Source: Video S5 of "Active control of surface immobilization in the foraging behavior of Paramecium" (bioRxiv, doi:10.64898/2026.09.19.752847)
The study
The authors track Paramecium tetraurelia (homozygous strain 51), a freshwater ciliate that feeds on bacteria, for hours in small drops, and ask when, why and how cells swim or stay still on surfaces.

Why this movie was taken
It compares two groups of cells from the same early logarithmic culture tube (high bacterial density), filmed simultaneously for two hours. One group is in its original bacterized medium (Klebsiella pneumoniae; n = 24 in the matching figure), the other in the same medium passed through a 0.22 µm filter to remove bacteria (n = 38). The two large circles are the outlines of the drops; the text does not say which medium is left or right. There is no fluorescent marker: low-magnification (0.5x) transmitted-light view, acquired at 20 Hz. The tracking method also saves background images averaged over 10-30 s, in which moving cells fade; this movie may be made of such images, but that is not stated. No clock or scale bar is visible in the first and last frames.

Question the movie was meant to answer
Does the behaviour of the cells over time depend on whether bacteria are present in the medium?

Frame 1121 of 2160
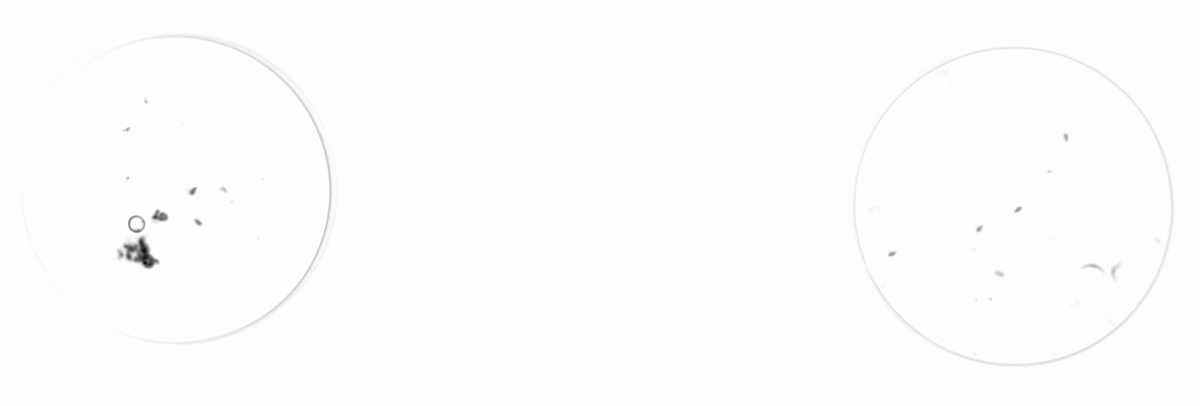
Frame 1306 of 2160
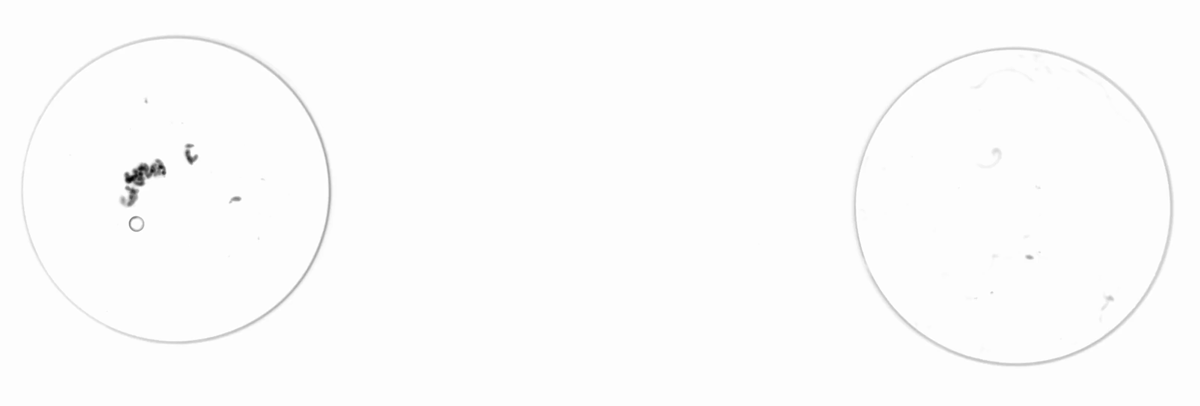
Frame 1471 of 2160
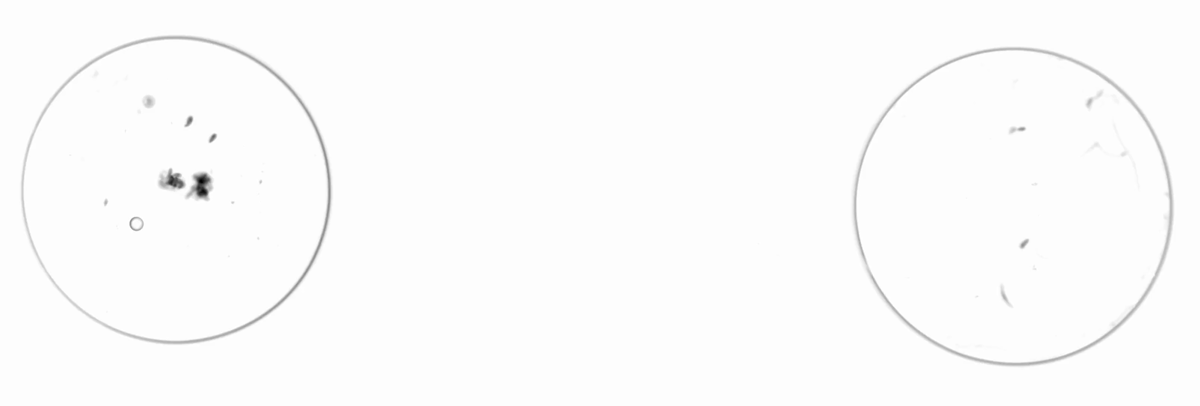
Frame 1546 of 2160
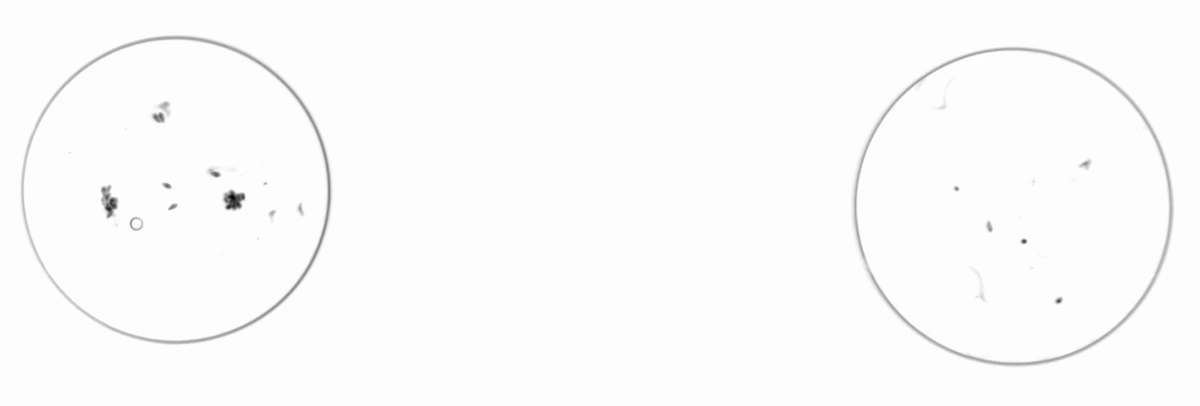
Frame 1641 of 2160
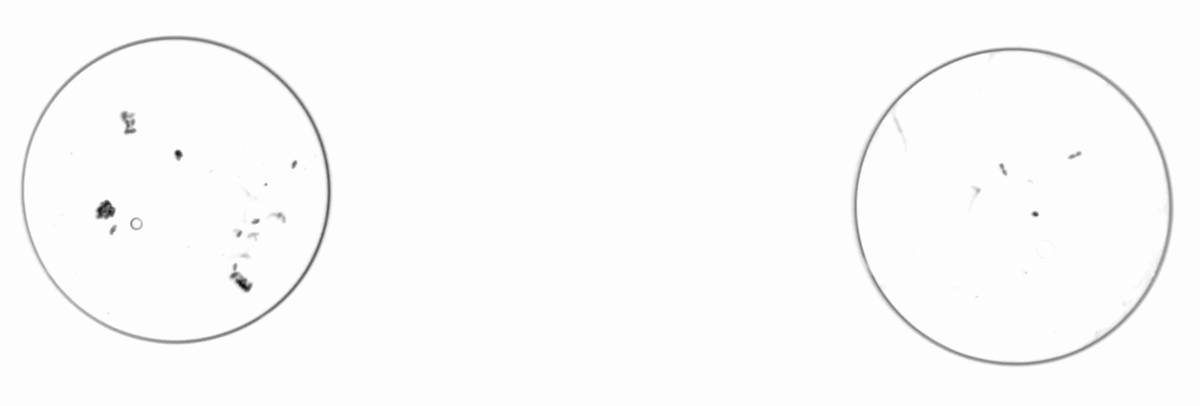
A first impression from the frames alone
Settling recurs at pre-existing specks. Three specks were in place before cells stopped at or beside them. A faint disc, probably a circling cell, surrounds the upper speck at 1471. A V-shaped body lies there at 1478, and about four cells lie nearby by 1540. A lone cell rests beside the inner speck around 1294-1417, and the larger clump later parks at about the same spot (1540-1601). The outer-middle speck stands alone until about 1725. From about 1786 to 2156 a cell, a short chain and then a pair occupy nearly its position. The notes mention single encounters but not this repetition. Inference: specks, perhaps small bacterial flocs, may be the sites that convert swimmers into stayers and seed groups. Positions were judged by eye on contact sheets, and other specks stay empty.

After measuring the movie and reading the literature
Some Paramecium stops happen at tiny pre-existing specks
In a drop containing food bacteria, single Paramecium cells and small groups stopped beside tiny specks already on view about twice as often as at shifted nearby spots, though most specks drew no long stop and it is untested whether the specks are bacteria or cause the stops.

The tests that would settle this, labelled bacteria and inert beads, cannot be run on these movies. What follows is association. Of 106 speck tracks in the bacterized drop, 85 drew no long stop by single cells or small groups, and a per-speck cover comparison was not significant (37 above their own null, 59 below; p=0.21).

The three examples are real. The inner speck was tracked from frame 181 and had five visits of at least 80 s; a cell pivots with one end on it, moves off and leaves it behind. The outer-middle speck is visited, left alone at 1849 and occupied again. At the upper speck a cell circles and stops and others join, but this speck did not stay fixed: it vanished as a similar blob appeared in the group.

Across all tracks, single cells and small groups made 137 arrivals against about 74 expected and 29 long stops against about 10, at locally shifted sites or at the same radius elsewhere (p=0.005). If the site had to be empty for ten kept frames first, it was 80 against 45 and 18 against 5. Twenty-one tracks had a long stop against 8 expected. Dropping the named specks leaves 117 arrivals against 66. Adding large clumps weakens this to borderline or none, and in frames 1081-1620 alone long stops were not enriched. A second bacterized drop, S4, gave 9 long stops against about 1. The filtered drop had too few stops to compare.

In close-up S2, 7 of 10 bottom-surface cells I could judge had the anterior against a granular, bacterial-looking clump; none of 3 on the top surface touched one. I infer, but cannot show, that the specks in this movie are such clumps and that contact prompts stopping to feed. Cells may also build them: a cell had recently been at 25% of new speck sites against 10%, and specks grew over 19 of 25 visits against 46 of 78 gaps without a cell (p=0.007). Specks are not needed for stopping, since the paper reports it in bacteria-free inorganic medium.

The paper reports biofilm attachment and bacteria-dependent stopping and suggests contact sensing, but I found no analysis by speck. Clinging to solid bodies is known since Jennings. What is left as new is the count of stops at individual specks. Fig. 1G at 1 h matches frames 717-721, so the movie seems to run about three hours rather than two.

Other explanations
1. Reverse cause: resting cells gather or deposit the specks. FOR: 25% of 84 later-born tracks had a cell at the site in the 12 kept frames before, vs 10%. Specks darkened or grew across 19 of 25 visits vs 46 of 78 gaps without a cell; median log change 0.26 vs 0.10, p=0.007 (visits within a speck are not independent). AGAINST as sole cause: excess remains at sites empty for 10 kept frames. Likely a partner process (about 60% that it contributes; 20% that it alone explains most of the excess, for instance if cells return to earlier resting places).
2. Inert contact with any debris: not excluded (about 20%).
3. Local crowding or a favoured region: weak; local shifts and same-radius rotation give about equal nulls for small groups, and the excess fades by about 8 px. About 5%. For all cells including clumps, the rotation null is not beaten (p=0.06-0.08), so clump position may be regional.
4. Segmentation: inner 2.5 px excluded and cells need 18 px or more; slight leakage from large specks is possible. About 5%.

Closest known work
Source preprint 10.64898/2026.09.19.752847 (opened) is nearest: same species and movie, bacteria-dependent stopping, biofilm attachment, and Jennings 1897 quoted on paramecia clinging to solid bodies. Left as new: a count of stops at individual pre-existing specks.
PMC10206458 (opened by keyword passages): P. tetraurelia at inert pillars of about 150 um radius scatters or gives avoiding reactions; intervals when the object was immobile were removed, so it cannot speak to stops.
PMC6284593 (opened by keyword passages): P. caudatum slides on surfaces because cilia near the wall stall; states that nutrition deposits on interfaces; no specks.
PMC9663998 (abstract only): Stentor anchoring and geometry. PMC5856895 (abstract only): Aspidisca on activated-sludge flocs.
From memory, untested: Jennings described paramecia resting against bacterial zoogloea.

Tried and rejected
Longer stays at specks: p=0.05 for small groups, p=0.27 for all cells; not claimed. Large clumps drawn to specks: not supported. Per-speck cover test: not significant. 'Fixed' upper speck: rejected. Filtered drop as control: uninformative. Time base of 3.3 s per frame: rejected for 5 s. In frames 1081-1620 alone, long stops were not enriched (1.54 vs 0.77, p=0.21 for small groups; p=0.66 for all), though small-group arrivals were (p=0.013). 'Many' cells at clumps in S2 narrowed to 7 of 10 judged. First S4 run failed on memory, redone. Not done: independent speck detector, correction for several tests, joining broken tracks.

